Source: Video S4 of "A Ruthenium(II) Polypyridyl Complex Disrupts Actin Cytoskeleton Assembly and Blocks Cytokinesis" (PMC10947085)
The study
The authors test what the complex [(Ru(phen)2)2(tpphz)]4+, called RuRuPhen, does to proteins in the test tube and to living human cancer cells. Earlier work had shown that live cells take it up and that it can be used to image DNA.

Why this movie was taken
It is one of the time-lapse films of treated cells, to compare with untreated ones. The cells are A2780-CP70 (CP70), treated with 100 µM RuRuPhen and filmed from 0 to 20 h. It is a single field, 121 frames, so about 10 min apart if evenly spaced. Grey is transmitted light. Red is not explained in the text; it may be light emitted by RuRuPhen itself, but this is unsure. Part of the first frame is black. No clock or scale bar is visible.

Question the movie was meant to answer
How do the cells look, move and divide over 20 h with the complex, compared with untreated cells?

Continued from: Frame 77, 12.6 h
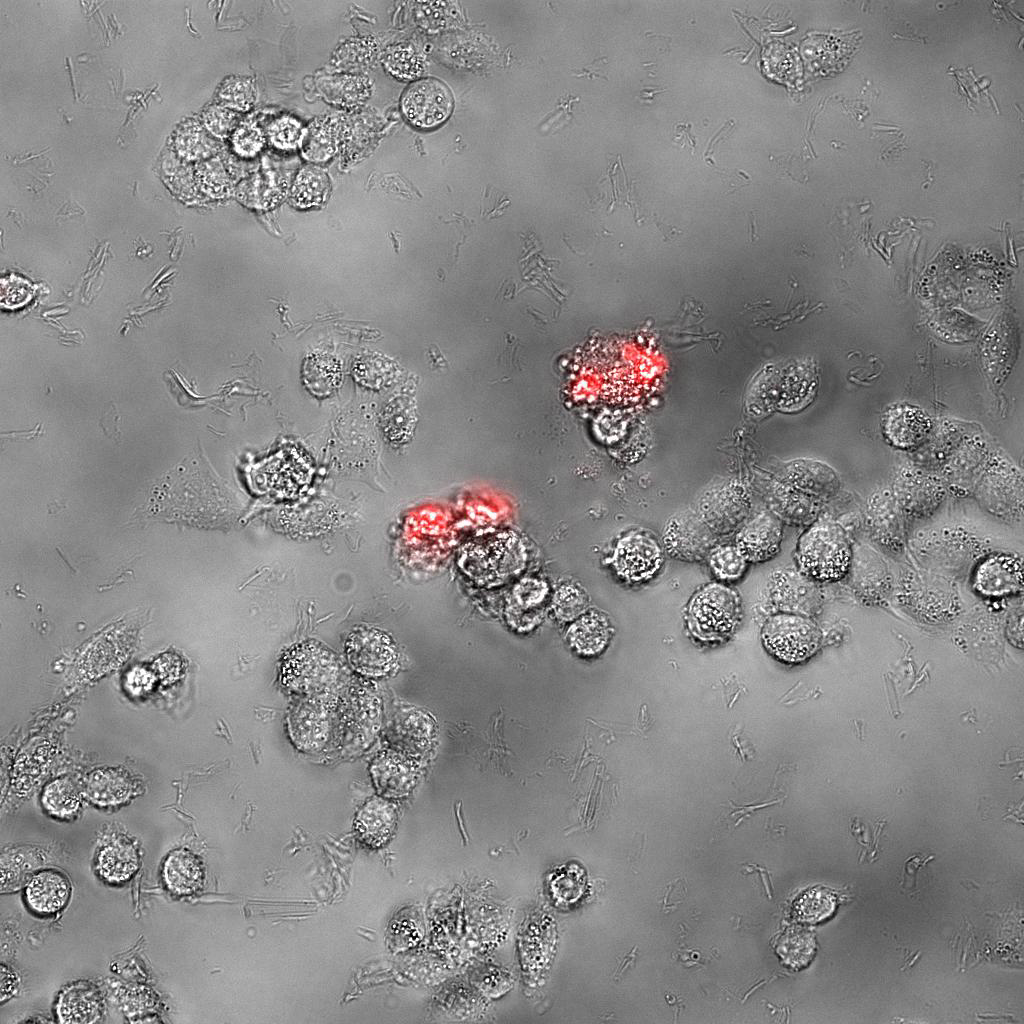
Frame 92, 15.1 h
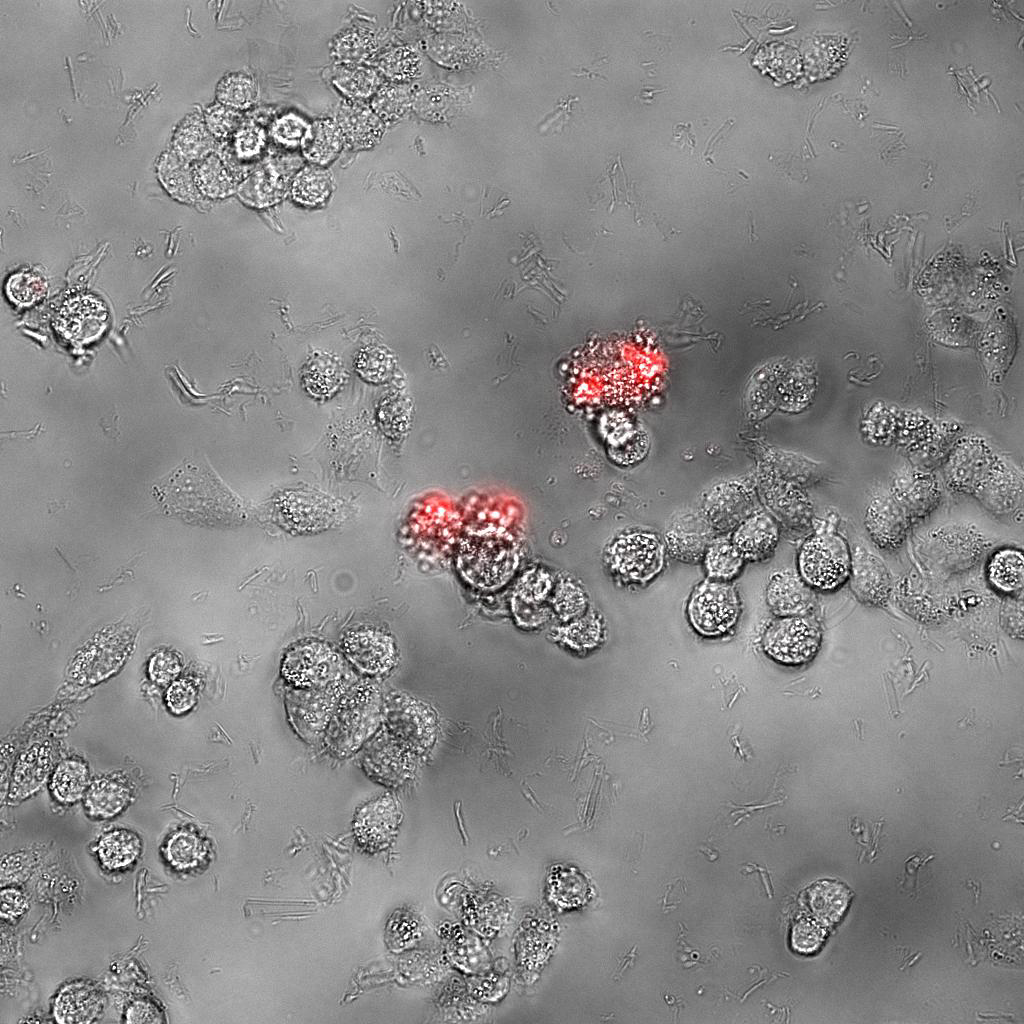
The cells still complete division about 13 h into RuRuPhen. The flat cell that rounded at the lower left is smaller and paired with spreading material by 12.8 h, so it has probably divided. Two cleavages are unmistakable by 13.4 h. The round cell at the tip of the right-hand island becomes two, and by 15.1 h both daughters are granular, knobbly cells rejoined to the island. The smooth sphere beside the upper island, round for over an hour, splits into two daughters that settle back onto the dish within about 20 minutes. The contractile ring and re-adhesion therefore still work.

The long-rounded cell near the right-hand island remains undivided but grows and withdraws short protrusions, favouring poor adhesion or stress over mitotic arrest. Its detached neighbour re-forms a narrow contact with a small cell; they were already separate, so this is adhesion rather than cleavage.

The spiky cell leaves the flat cells and reverses direction near the left edge while its neighbours stay put. My preference for drift is therefore less secure; fast amoeboid migration is possible.

Both large dead masses keep their signal. Faintly signalling, ring-like vesicles now lie nearby, probably shed apoptotic bodies. A small round cell at the left edge holds a weak patch, but attached living cells remain dark.

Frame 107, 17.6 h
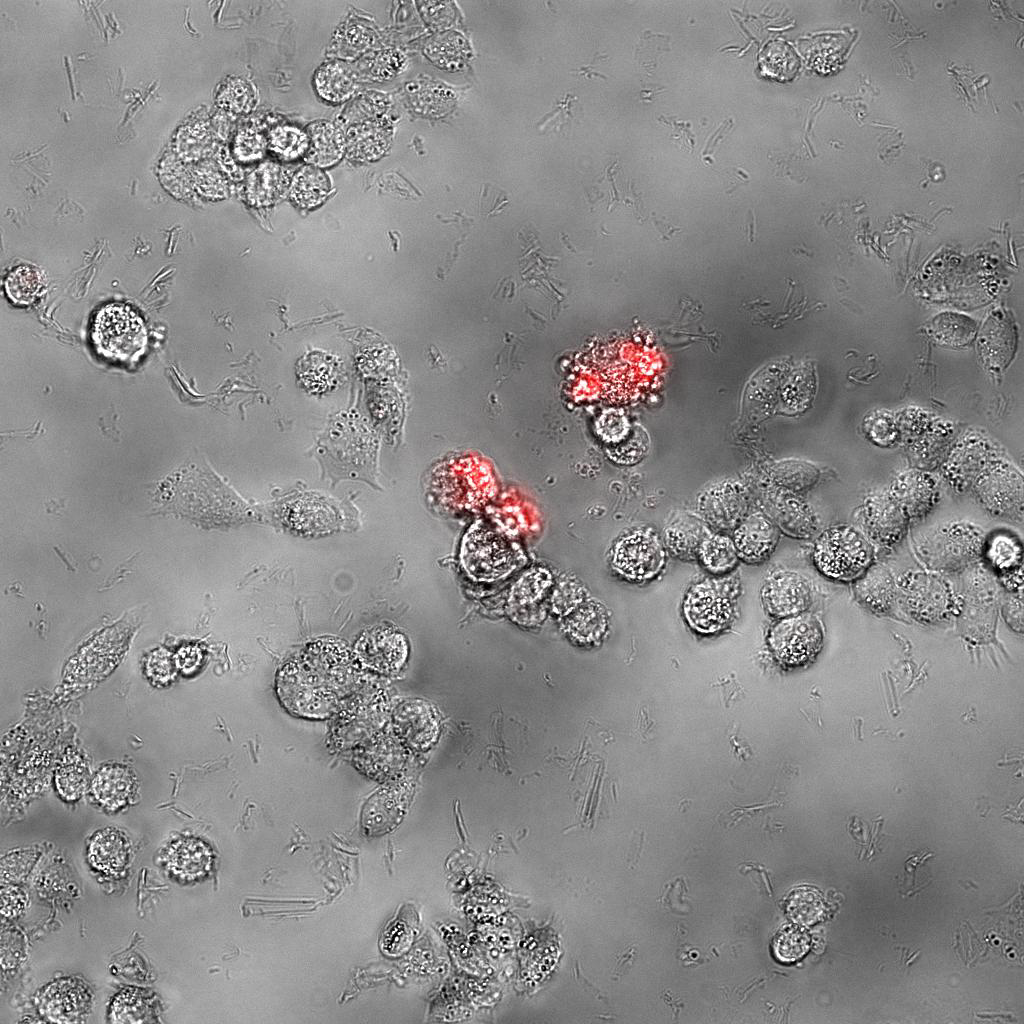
The cells mainly reshape and re-anchor over this interval, and cleavage has become rare. The one candidate is a large cell at the right edge, smooth and refractile for over an hour and rounded for longer, which gives way at 17.5 h to two smaller bodies in contact. This is probably division, though the frame edge hides part of it.

The rounded cell near the left edge, probably the former spiky cell, draws out a pointed process by 16.3 h, pulls in to a smooth sphere by 16.8 h, then regrows small protrusions. Such reversible shape change needs a working cortex, so it supports active amoeboid behaviour with poor adhesion over pure drift.

Near the lower cluster, a round cell joins its neighbours, and the oval cell above elongates against its group, so adhesion still works. The long-rounded cell by the right-hand island remains undivided. A cell in the bottom group pushes out a large clear bleb by 17.5 h, without signal.

The signal-bearing dead lobes swing around their rounded partner and back, probably passively while tethered. Signal stays concentrated in dead material; a possible faint speck in one attached cell is too weak to show uptake. Vesicles sharpen in many cells at once, indicating refocusing rather than accumulation.

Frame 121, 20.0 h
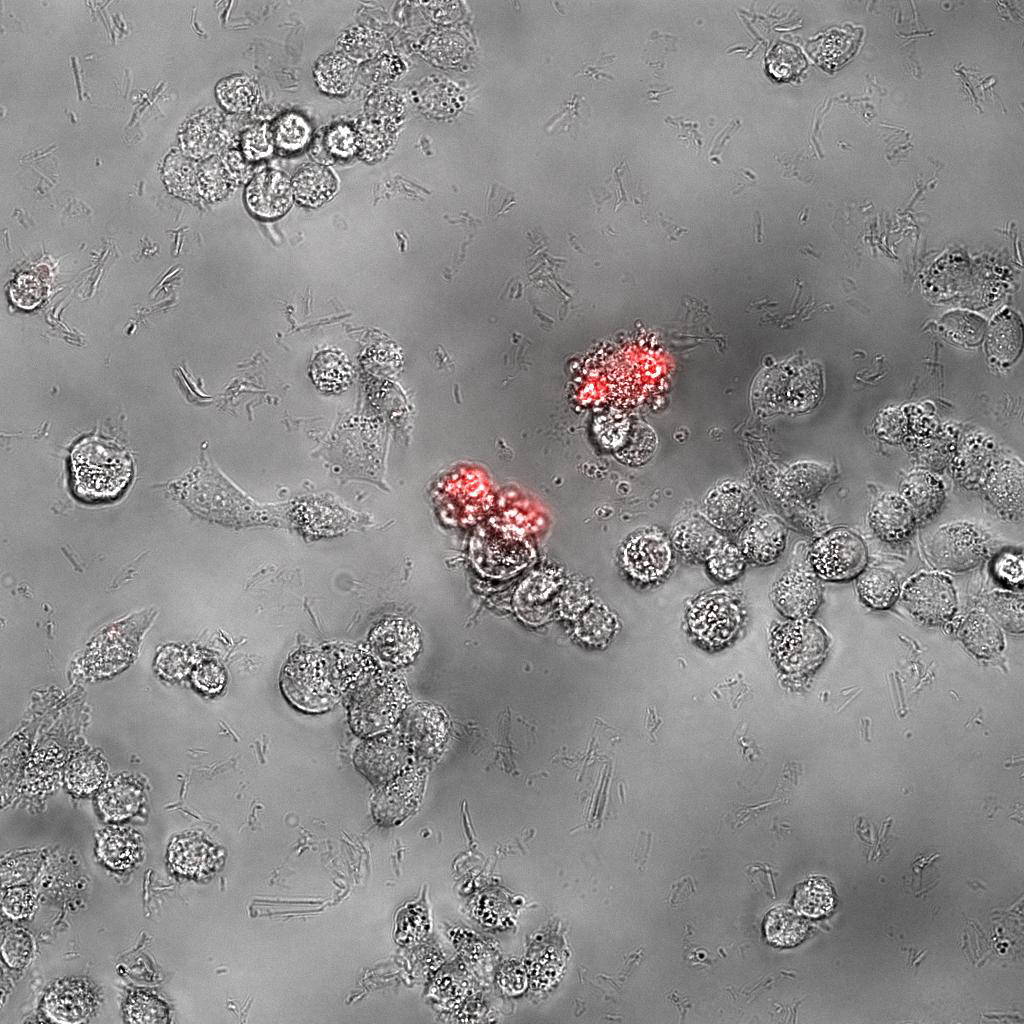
Cells can still divide 18 h into RuRuPhen, though rarely. Beside the bright pair in the upper island, a cell is a smooth sphere at 18.0 h and by 18.3 h has become two smaller cells, which persist. A cell at the lower edge of the same island rounds up between about 18.7 and 19.2 h and is still undivided at 20.0 h. The bar across it is not good evidence of a metaphase plate: a similar streak, in line with the rod bundle lying under the island, was there for hours before it rounded. Mitotic entry is likely, its outcome unknown.

In the bottom group, a cell pushes out and withdraws large clear blebs until about 19.3 h, then becomes compact again, with no signal. Blebbing can thus be reversible here, and its membrane probably stayed sealed.

The spiky cell briefly becomes pear-shaped, rounds, then partly reverses its path, fitting weak adhesion with an active cortex and perhaps some drift. The long-rounded cell by the right-hand island remains undivided.

Strong signal stays in the dead masses; its shift over the rounded partner probably reflects tilting. A faint speck appears in one spread cell near the left edge in the last two frames, perhaps endosomal uptake or adhering debris, without a bright nucleus.

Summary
A2780-CP70 cells keep cortical contraction, some adhesion and mitosis working in RuRuPhen, while a few die. Cells round, cleave and respread: divisions are frequent from the start, come in a burst at 4.5 to 9 h, and then thin out, with two at 13.4 h, a probable one at 17.5 h and one at 18.2 h. Most cleave within about an hour of rounding. Islands persist and reshape, but many cells stay compact or round.

One large cell blebs at 1.5 h; another collapses at 3.7 h and balloons at 6.9 h. Signal, probably RuRuPhen emission, becomes strong only in such bodies and an older dead one, after visible collapse, suggesting that leaky membranes expose nucleic acid or other binding sites. It is patchy at 4.4 h, intense from about 5.7 h and held to 20.0 h. Attached cells stay essentially dark, without bright nuclei. The lower part of the first frame repeats 4.9 h and is not a starting state.

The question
Treated cells divide, touch and move, so 100 µM RuRuPhen does not promptly stop mitosis or kill most cells. Compared with the untreated films, they spread and fill the dish far less. The cell-covered fraction stays near 0.37 throughout here, while an untreated film starting at the same 0.37 reaches about 0.87 by 19.5 h and is nearly confluent. The other treated film rises only from 0.37 to about 0.5. This fits an open report citing earlier work in CP70 cells, in which the complex binds actin monomers, hinders filament assembly, slows movement and blocks late cytokinesis (PMC9890726). The movie itself reports shape and growth, not actin, and I saw no clear failed cleavage. With few fields, and with divisions counted by eye only in this film, death rate and mitotic duration remain uncompared.

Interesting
Signal follows death by two to four hours in the two cells seen dying. RuRuPhen may report late membrane failure rather than uptake. An untreated film also shows faint signal in a granular clump at unmatched display gain, so some could be autofluorescence. I am fairly confident of the order, less of the mechanism; a dead-cell dye and emission spectra would test it. Related Ru-tpphz probes stain nuclei of live MCF-7 cells (PMC4298790), so the dark nuclei here deserve longer exposures or ruthenium measurement.

Rod-like fragments lie between cells in both treated films and neither untreated one; in the other treated film they are sparse early and plentiful by about 5 h. They could be precipitate containing the complex, lowering the free dose. Spectra or elemental analysis would decide.

The pair that separates by 6.2 h near the left edge looks like one broad, spreading cell by about 10 h; the round pair there later comes from another division at 8.6 h. Overlap or cytokinesis regression are both possible; confidence is low. Nuclear and membrane labels would decide.

